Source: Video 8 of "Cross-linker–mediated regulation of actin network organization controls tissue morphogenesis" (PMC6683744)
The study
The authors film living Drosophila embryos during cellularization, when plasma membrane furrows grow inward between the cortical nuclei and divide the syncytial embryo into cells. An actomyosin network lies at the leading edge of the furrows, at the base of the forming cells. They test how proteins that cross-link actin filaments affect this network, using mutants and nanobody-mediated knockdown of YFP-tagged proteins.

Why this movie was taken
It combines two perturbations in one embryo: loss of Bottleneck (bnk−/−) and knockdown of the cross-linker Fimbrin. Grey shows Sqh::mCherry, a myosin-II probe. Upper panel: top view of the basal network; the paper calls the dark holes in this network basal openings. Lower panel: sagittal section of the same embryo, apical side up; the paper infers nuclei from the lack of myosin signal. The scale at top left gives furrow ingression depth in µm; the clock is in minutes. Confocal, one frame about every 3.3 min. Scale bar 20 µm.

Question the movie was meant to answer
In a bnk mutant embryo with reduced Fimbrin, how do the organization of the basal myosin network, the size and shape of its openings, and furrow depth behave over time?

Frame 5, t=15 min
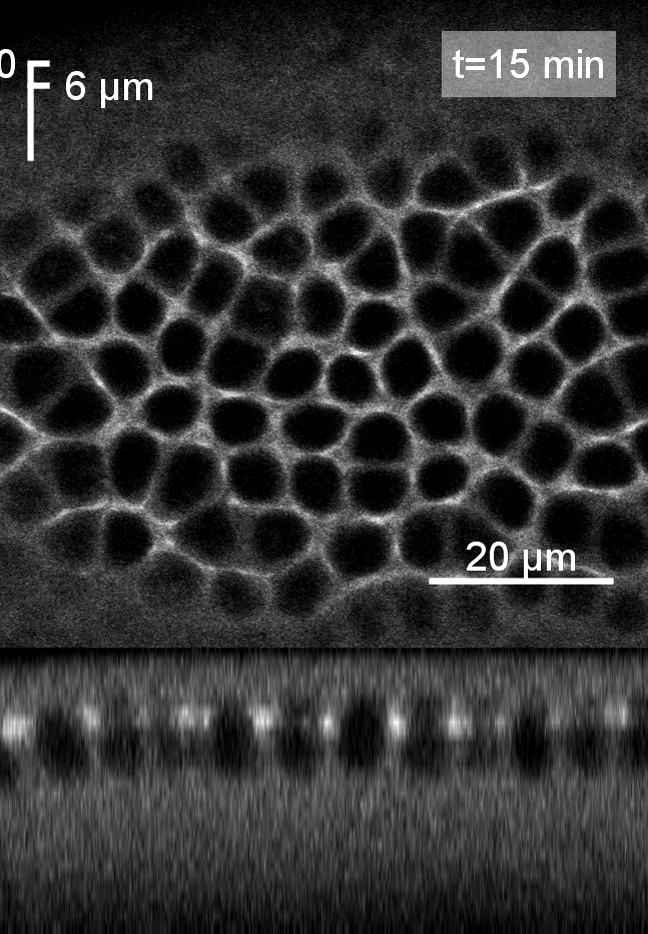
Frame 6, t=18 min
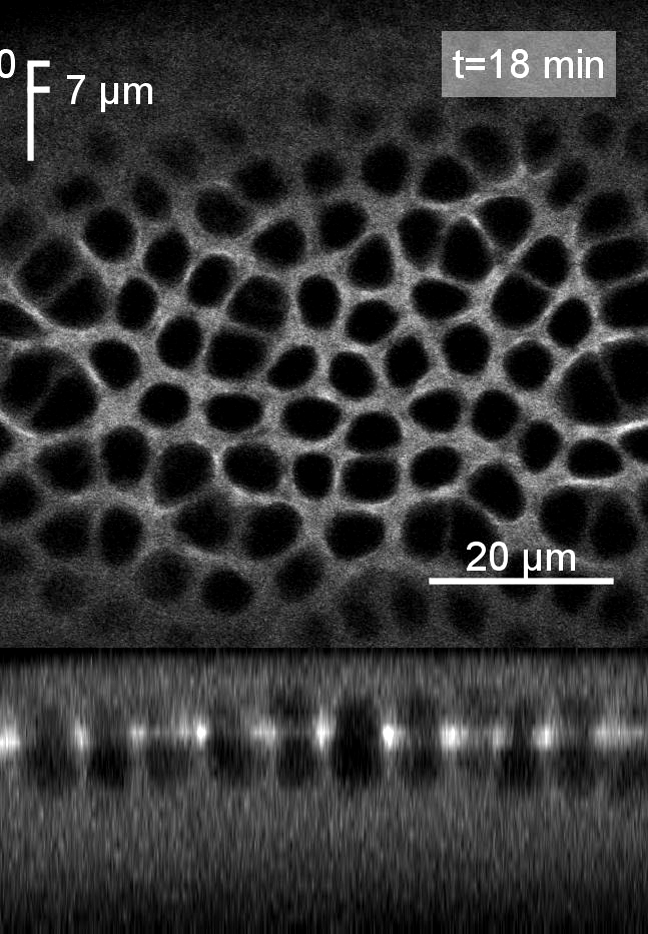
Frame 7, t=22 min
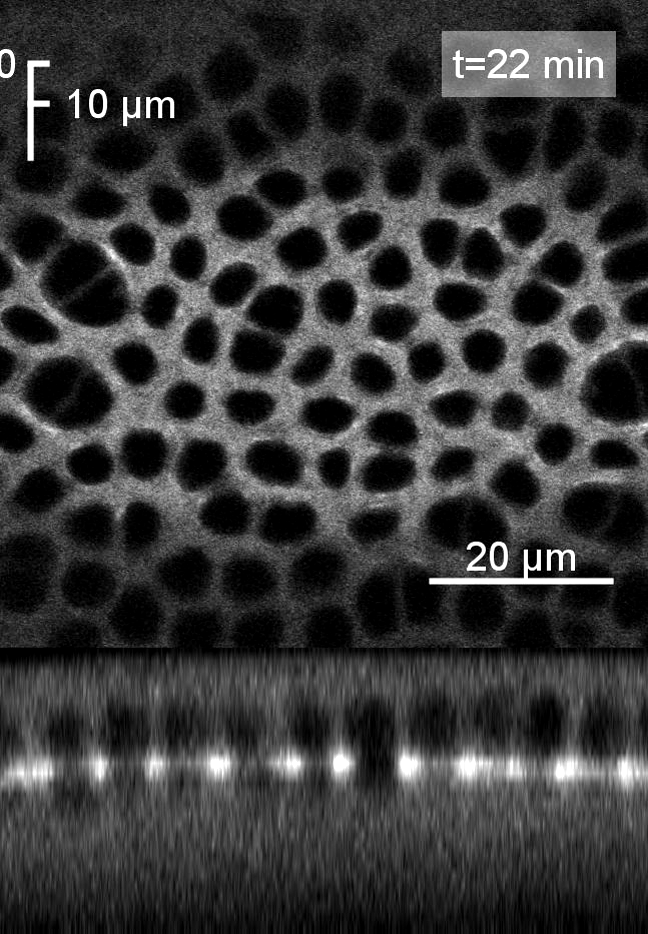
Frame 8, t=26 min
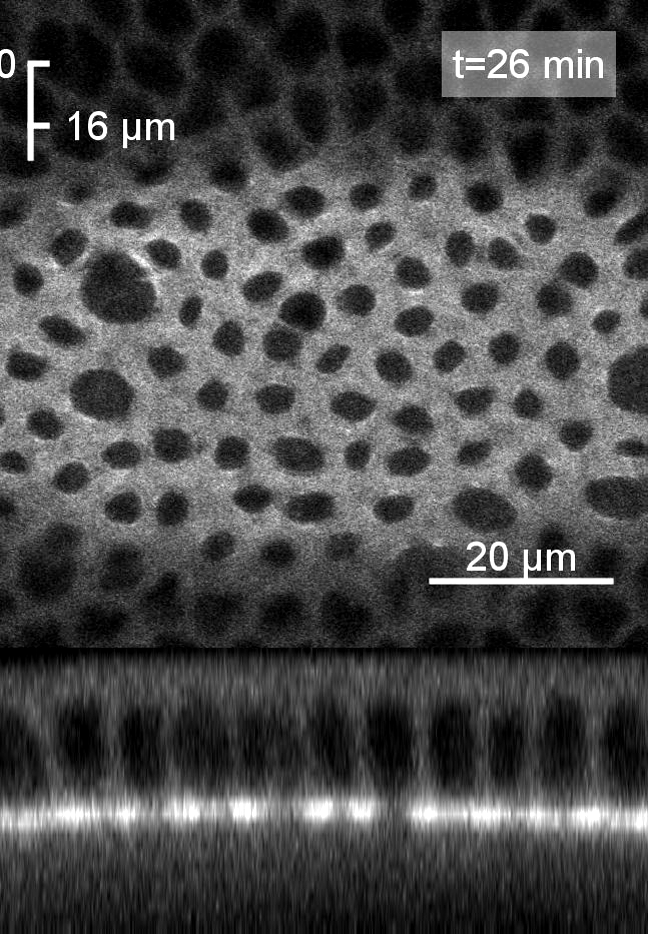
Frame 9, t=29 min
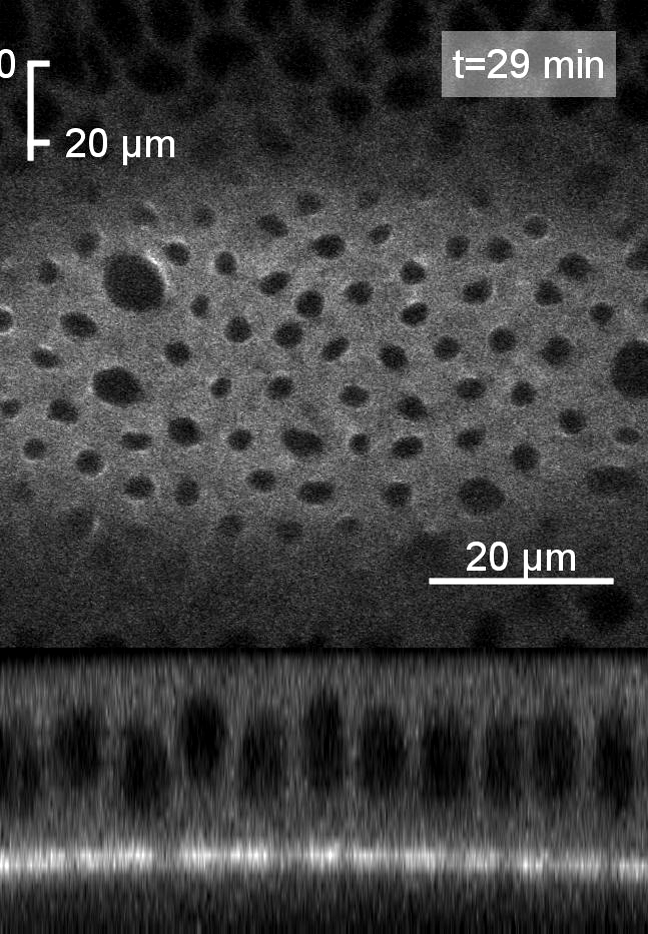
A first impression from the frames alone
Weak partitions inside strong shared outlines disappear, leaving one oversized basal ring for two units. Seen: at 15-18 min several paired openings lie inside one strong curved myosin outline with only a thin, faint line between them. By 22 min the largest pairs have rounded as a unit. By 26 min their partitions are gone at this level, and each pair closes afterwards as a single ring. Inference: tension is carried by the outer outline, and a myosin-poor edge gives way to it, so two nuclei come to share one base. With less Fimbrin, edges may share load poorly, so that weak edges fail instead of recruiting myosin. The background describes size and shape of openings but not fusion of openings. The movie does not show whether the membrane itself is lost, or whether that furrow merely lags above the plane.

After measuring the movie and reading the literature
Some embryo compartments merge as their divider fades
In one fly embryo lacking two actin organisers, five neighbouring pairs of compartments that were separated by a thin, myosin-poor divider each end up showing a single oversized opening at their base; whether the membrane between them is really lost was not tested.

What is not known comes first: no membrane or nuclear marker was filmed, and I could not place the sagittal panel on a merged pair. So the movie shows dividers vanishing from one plane, not cells proven to share two nuclei.

During cellularization every nucleus in the fly blastoderm should get its own basal ring. In this one embryo, lacking Bottleneck and with less Fimbrin, five neighbouring pairs are divided by only a thin line at 22 min and show a single opening at 26 min. The first reader named three; the other two lie on the sloping margin, where focus is less certain.

In the in-focus area 6-8 of 56-73 edges per frame had less than half the local network contrast. None did in one control, one bnk-only and one Fimbrin-knockdown movie, although the cut was chosen afterwards and the diffuse bnk network could hide thin lines. In three merging pairs the partition fell to 0.28, 0.18 and 0.05 of the outline by 22 min. Three other weak pairs began just as weak and stayed apart (0.38, 0.67, 0.35), so a thin divider is not a doomed one and the two groups nearly touch. Two measurable merged openings covered 50 and 32 square microns against a median of 10.4, then shrank 2.9- and 3.5-fold against 3.1-fold for singles. They close like the rest, from a larger start.

Two readings remain close in weight: the furrow regressed, or it lagged above the plane while the front dropped from 10 to 16 microns. The reader's mechanism, a tense outline overpowering a weak edge, has no recoil or force measurement behind it. Blaming Fimbrin is weaker still, since there is one embryo per genotype and the bnk Cheerio double may show similar dividers by eye.

The paper reports partly rescued organisation, normal morphogenesis and 70% normal gastrulation. Keyword searches of text, supplement and reviews found no merged openings. Its Fig. 7H shows paired openings with thin dividers, unremarked, which supports the weak edges but not their loss.

The nearest paper opened reports furrows regressing between adjacent nuclei and multinucleate cells in sry-alpha embryos; nullo, RhoGEF2 and dia mutants lose furrows too. What remains new is the genotype and a live view of thin edges with two fates. I call it a real observation, a new case of a known kind, with cause untested. Membrane and nuclear z-stacks, counted in several embryos of all four genotypes, would settle it.

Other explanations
1) Lagging furrow: the partition is intact but shallower than the front, and leaves the imaged plane (about 45%; a form of falling behind, so it overlaps with the best explanation). For: the front drops from 10 to 16 um between frames 7 and 8; traces persist in frame 8 in one pair. Against: not seen again by frame 10 at 24 um, but the plane follows the front, so this is weak evidence. Test needed: z-stack; sagittal attempt failed.
2) Focus or curvature artefact only (about 10%). For: 2 of 5 pairs lie on the sloping margin and 1 at the image edge. Against: single rings around A and B are sharp.
3) Pre-existing weak edge, for example between sister nuclei (about 30%). For: low contrast is already present at 15 min. Untested: the preceding mitosis is not in the movie.
4) bnk loss or poor embryo health rather than Fimbrin (about 45%). For: one embryo per genotype; V7 bnk Cheerio KD may have similar dividers by eye. Against: 0 weak edges in the bnk-only movie, though its diffuse network may mask them.

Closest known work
Nearest, opened: PMC12324375 (passages): sry-alpha null embryos have destabilised and regressing furrows between adjacent nuclei and multinucleation, 100% of embryos. Same: loss of the divider between neighbours during cellularization. Different: gene, fixed tissue, furrow and nuclear markers showing true multinucleation. Left as new here: only the genotype (bnk with Fimbrin knockdown) and the live view that some thin edges fade and others do not.
Also opened in passages: PMC4825652, summarising missing or regressing furrow canals in nullo, RhoGEF2 and dia mutants; PMC4640550, sporadic furrow loss with Steppke over-expression; PMC4958320 and PMC8081525, where the searched words gave no account of fusion. Abstract only: PMC7546906, plastin and myosin in the C. elegans ring.

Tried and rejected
Sagittal check for a partition above the plane: could not be placed (best correlation about 0.5). Automated area ratios: for bnk-only, large objects up to 3.4 times the median were taken from the picture to be out-of-plane cells at the left, so not used as merging. First weak-edge count: gave 2-3 weak edges in Fimbrin KD, which in the plotted frame lay along the sagittal-panel border; replaced by cropped boxes. Starting contrast as predictor of merging: rejected. Failure of merged rings to close: rejected, they shrink 2.9- and 3.5-fold from frame 8 to 10 versus 3.1-fold for the single median.

